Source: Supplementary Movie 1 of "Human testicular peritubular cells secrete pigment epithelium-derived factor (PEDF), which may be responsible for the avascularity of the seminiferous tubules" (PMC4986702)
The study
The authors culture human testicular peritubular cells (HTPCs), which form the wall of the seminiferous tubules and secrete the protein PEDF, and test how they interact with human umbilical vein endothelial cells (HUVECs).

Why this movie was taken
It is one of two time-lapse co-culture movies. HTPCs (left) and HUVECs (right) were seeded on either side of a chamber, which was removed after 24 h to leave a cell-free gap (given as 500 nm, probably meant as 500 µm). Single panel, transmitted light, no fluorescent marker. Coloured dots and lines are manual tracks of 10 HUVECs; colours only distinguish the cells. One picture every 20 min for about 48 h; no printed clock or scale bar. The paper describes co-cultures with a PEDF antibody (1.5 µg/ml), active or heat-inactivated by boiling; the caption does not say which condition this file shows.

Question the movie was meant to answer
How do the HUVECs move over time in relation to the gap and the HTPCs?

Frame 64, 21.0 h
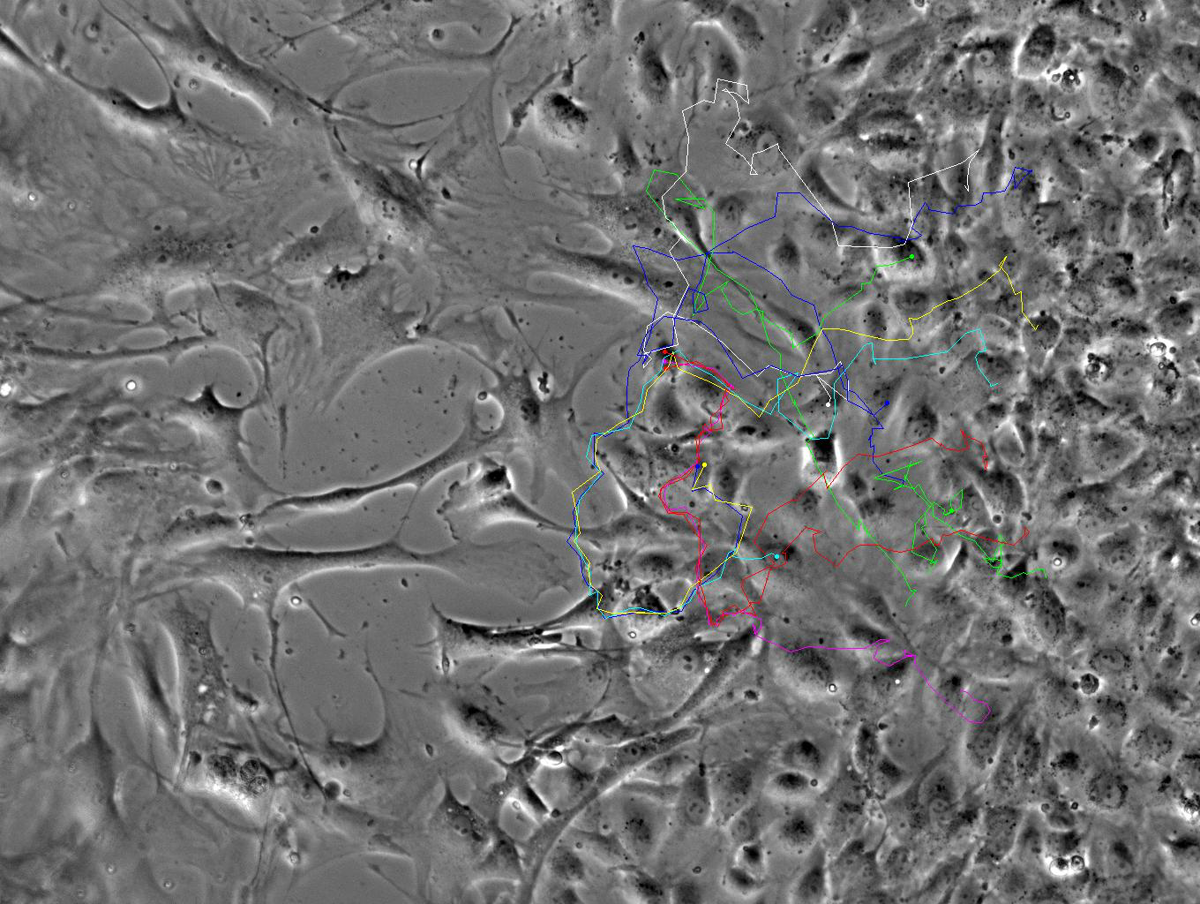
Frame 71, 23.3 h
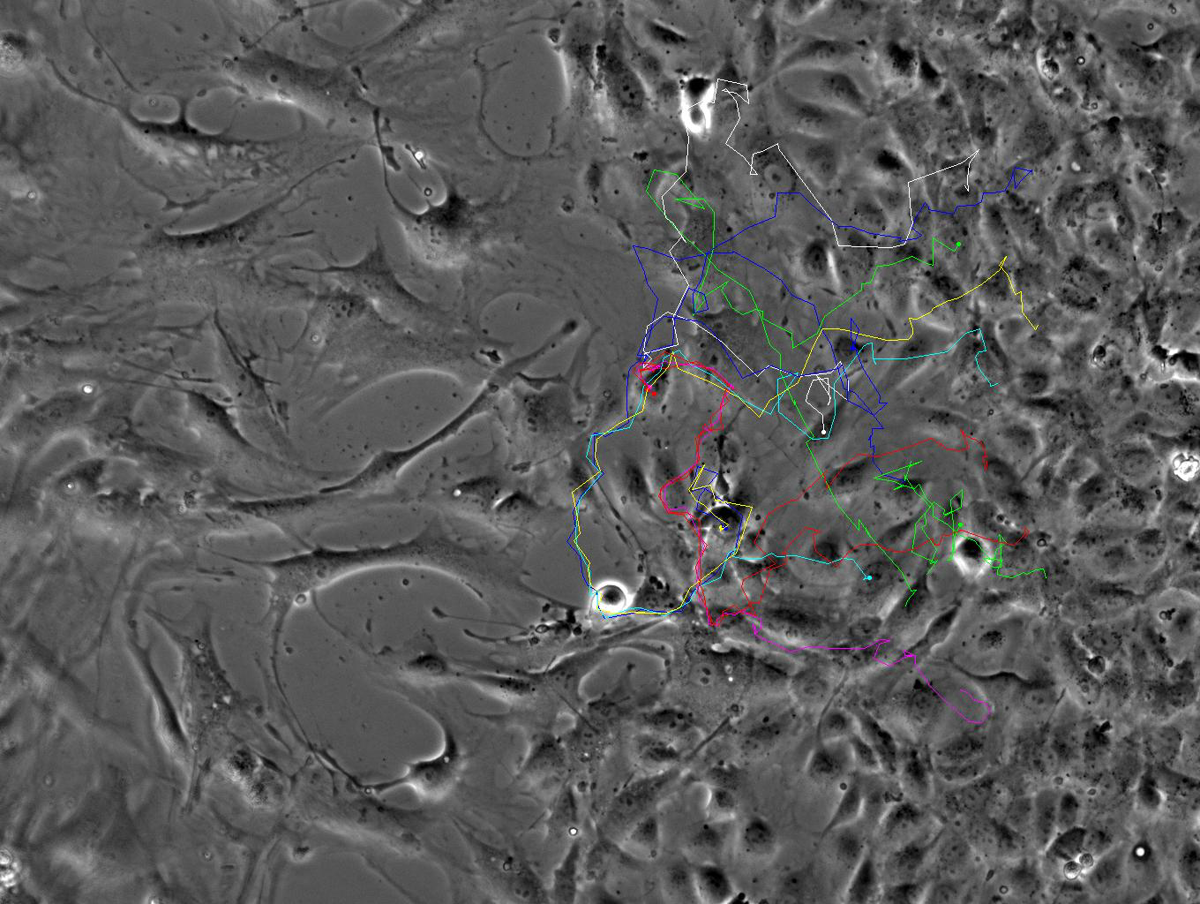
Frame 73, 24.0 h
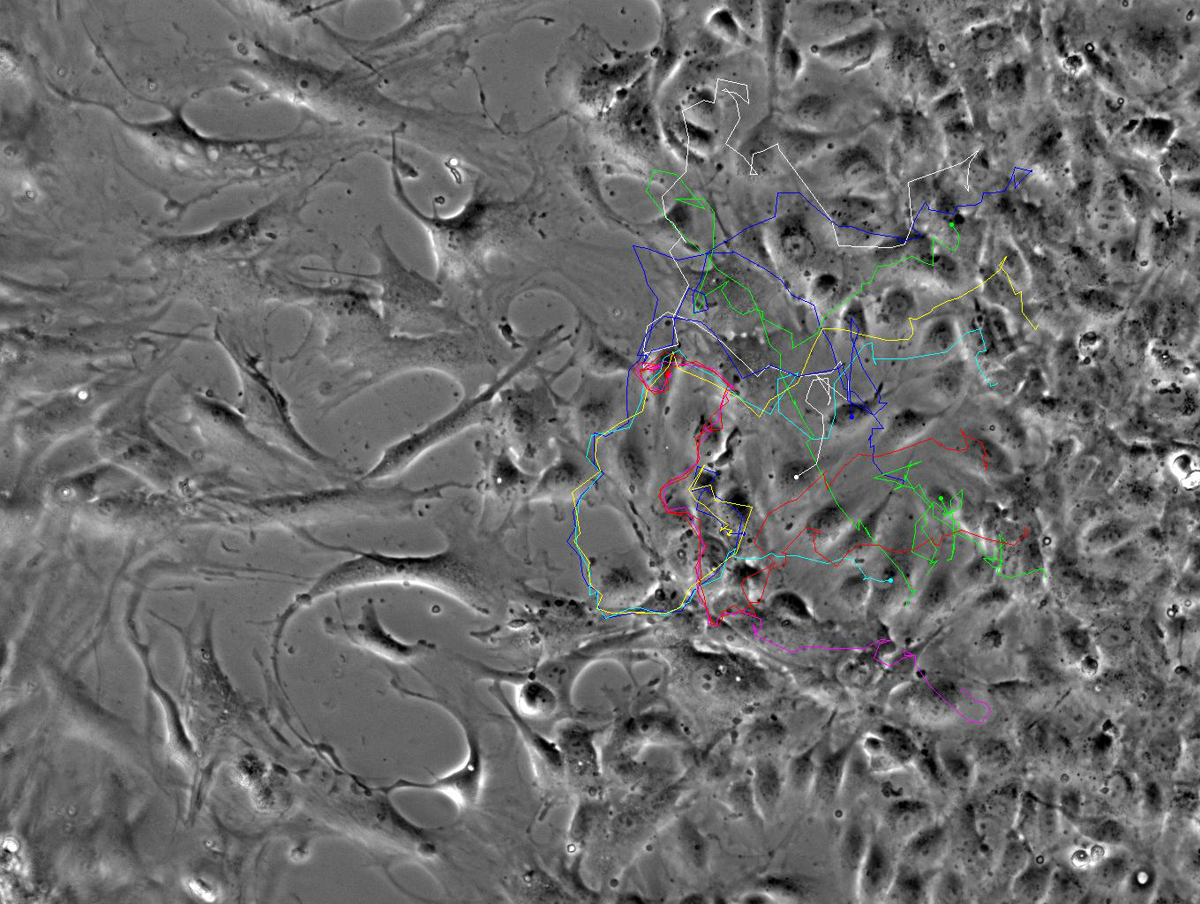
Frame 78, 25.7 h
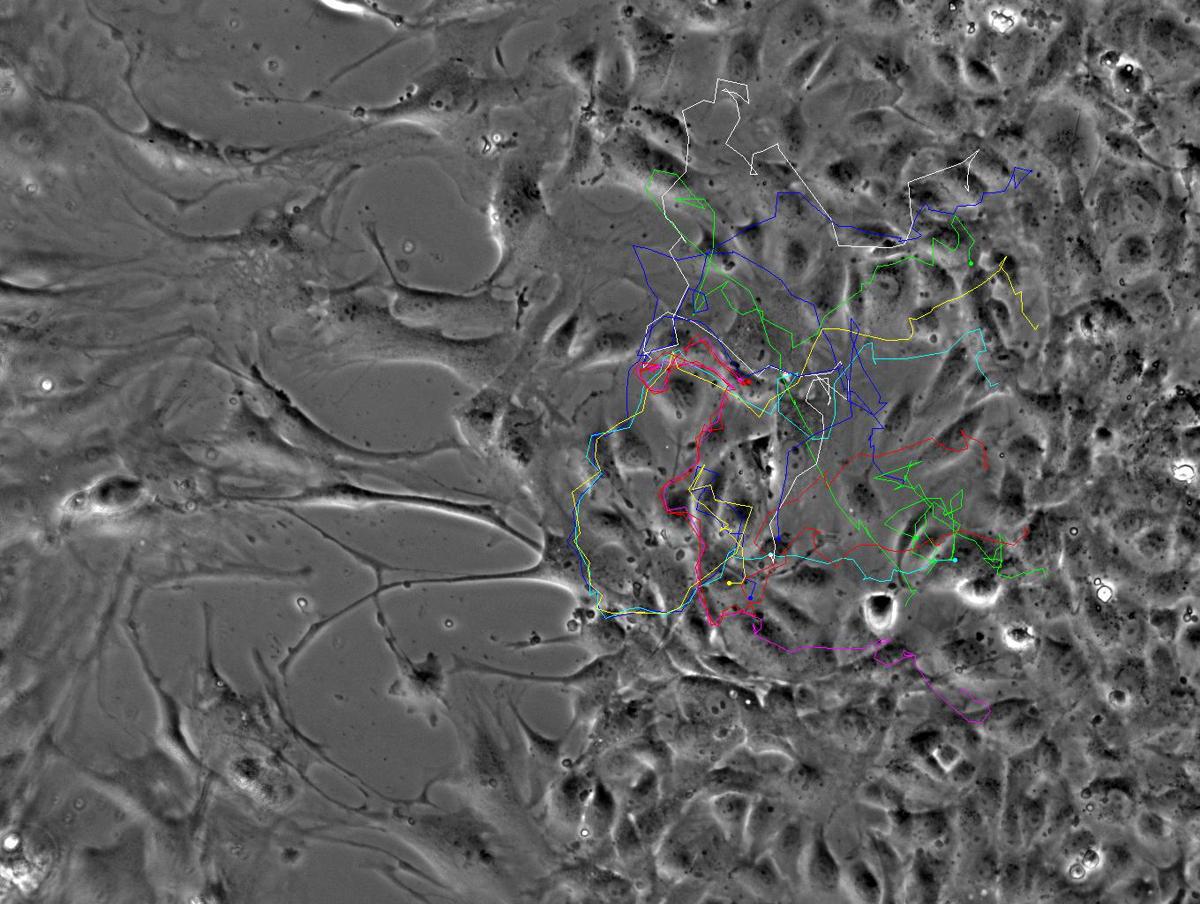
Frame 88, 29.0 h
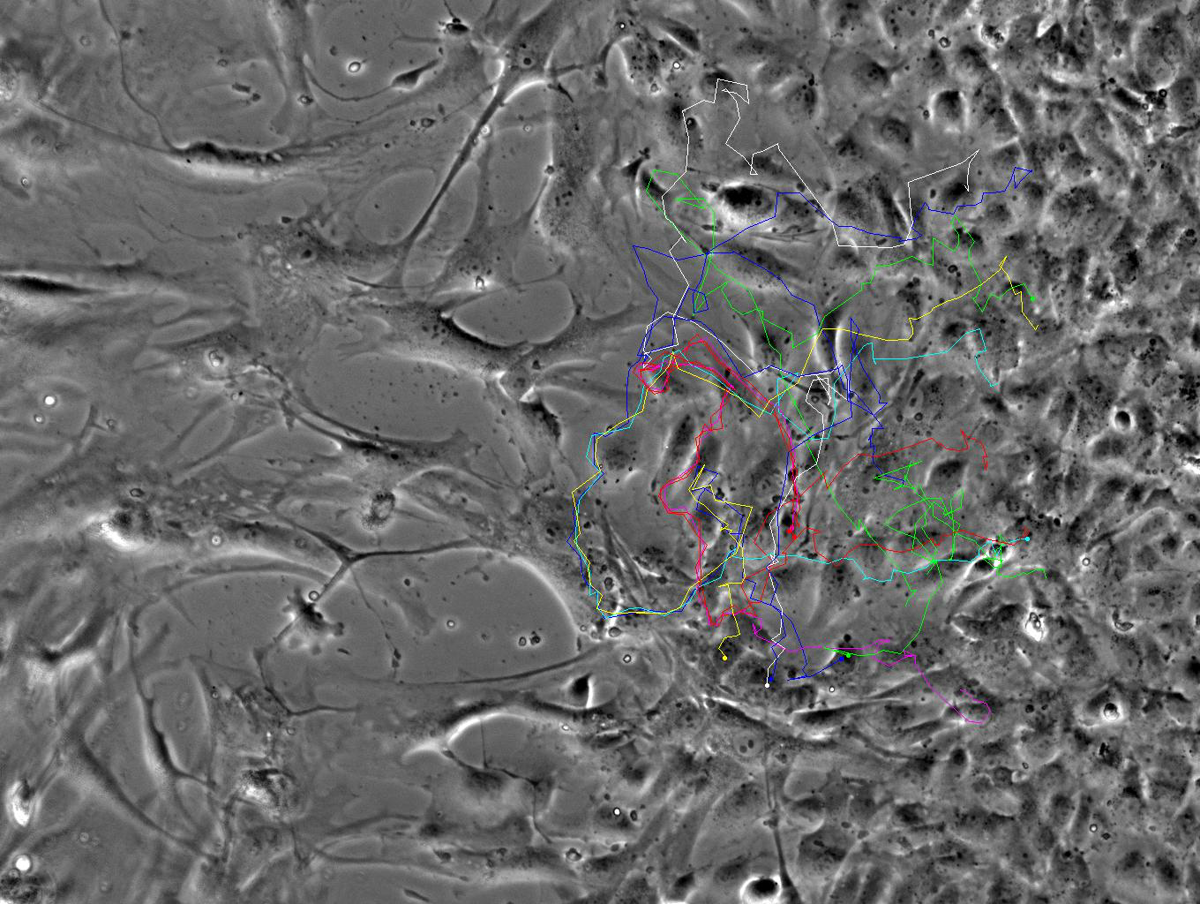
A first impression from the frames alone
The HUVEC sheet reverses from behind: rear rows withdraw first and fastest while boundary cells stay near the contact line. After a long stall, rows far from the HTPCs move away from them for about 25 h, while boundary HUVECs retreat less and still occupy part of the former gap (seen). Contact repulsion is usually strongest at the contact line, so motion that leads in the rear is unexpected (established knowledge plus inference). A diffusible HTPC factor acting on the whole sheet, tension relayed through junctions, or cells drawn into room beyond the field could each produce it. The background asks how HUVECs move relative to the HTPCs but does not predict a sheet-wide reversal.

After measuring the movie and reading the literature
Endothelial sheet backs off; rear-first not shown
In one of two movies, a whole sheet of blood-vessel cells drifts backward for about a day after meeting testicular wall cells, but the cells farthest away are not the fastest to retreat, and which rows turn first could not be settled.

What cannot be decided comes first: the available frames carry drawn tracks, the contact line has no marker, and a per-row onset test was not run, so which rows turn first is open.

The reversal itself is real in one of two movies. This is the boiled-antibody condition. HUVECs advance for about 15 h, meet the HTPCs, stall, and from about frame 64 drift rightward. In overlay-free windows 14 of 14 rear rows and 9 of 10 measurable front rows do so. Two specks that hold their place argue against stage drift, as does flow that differs across the field.

'Rear fastest' does not hold. Static tracks cover the boundary and middle rows and pull matches toward zero. With those windows included, rear rows look faster than front rows. With them removed, speed peaks at x 680-920 (about 3.5 px per frame) and is lower at the far rear (about 2.2), at all nine filter settings. The boundary band, which mixes both cell types and glass, only ties with the rear, so cells right at the border do appear to retreat less than those just behind.

'Rear first' is conflicting. Tracked cells in all three zones already move right in frames 47-64, and unfiltered flow turns first at the front. Yet filtered flow shows rear rows stalling at 41-47 while front rows still advance, and x 680-800 still advancing at 47-53. An earlier stall is not an earlier retreat, but it speaks for the first reader. So does the rise of manual-track speed with distance, although that binning selects retreating cells.

In the active-antibody movie the rear does not retreat and the front does so weakly in velocimetry, with sparse coverage; its tracked cells show no clear reversal. Its gap is wider, its HUVEC side sparser and its HTPCs advance less, so antibody dependence is untested here.

The likeliest account, inferred, is collective displacement of a cohesive sheet as HTPCs advance. Free space at the unseen far edge is a serious rival: cells leave the field steadily while blob counts stay at 94-110.

Fig. 3 and Supplementary data 2 plot the return of tracked cells (7 of 10 end right) and the text calls it repulsion. Displacement after collision is known in other monolayers (PMC9276766). What remains is a modest new case in one movie. Overlay-free replicates with matched gap and density, and the far edge, would decide.

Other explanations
1) Room or pull at the unseen far edge of the HUVEC patch (about 30%, alone or contributing). FOR: steady outflow at the right edge (+2.1) and a rear that stalls early; blob counts at x>900 are 94-110 over the retreat, a slight rise at most; the outer edge is also released when the insert is lifted (established knowledge). AGAINST: speed falls toward the right edge; no clear rear outflow in Movie 2. Far edge not imaged, so untested.
2) Soluble HTPC factor such as PEDF acting on the sheet (about 10% as sole cause). FOR: no rear retreat with active antibody. AGAINST: one movie per condition available; gap, density and HTPC advance differ; Movie 2's front still reverses in velocimetry.
3) Density relaxation after overshoot (about 10%). FOR: dense start, fast advance, recoil. AGAINST: nearly flat, unvalidated blob counts.
4) True rear-led withdrawal (about 5%). FOR: early rear stall and the manual-track gradient. AGAINST: filtered speed peaks in the middle rows; tracked front cells already move right at 47-64.
5) Stage drift (<1%): specks and non-uniform flow. Overlay artefact explains much of the rear-versus-middle contrast but not the reversal, which is present in overlay-free windows.

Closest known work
Nearest opened: PMC9276766 (passages): colliding monolayers displace each other for 15-20 h, including heterotypic MCF10A displacing MDA-MB-231, with whole-tissue velocity kymographs. Same: sustained displacement of one sheet after collision. Different: epithelial and cancer lines, not HUVEC with peritubular cells. PMC4986702 (opened): the same data, single-cell repulsion only. Abstracts only, not opened: PMC5550979 (Eph/ephrin heterotypic repulsion), PMC5990758 (backward-propagating velocity waves in one monolayer). Left as new: only the cell pair and the spatial extent of the retreat, in one movie.

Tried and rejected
Missing module and a full-resolution velocimetry timeout; redone at half resolution. Inpainted velocimetry seemed to support 'rear faster', but inpainting left fixed blobs, so overlay windows were excluded and thresholds varied. Dot search picked up old lines; replaced by dots that vanish next frame (Movie 2 part ran out of memory, rerun). Dropped from my first draft: 'front-initiated', because the filtered short windows at 41-53 do not support it; and 'overlay reverses front and rear', because the boundary band only ties with the rear. Not done: contact-line segmentation, per-row onset test, far edge, matched replicates.

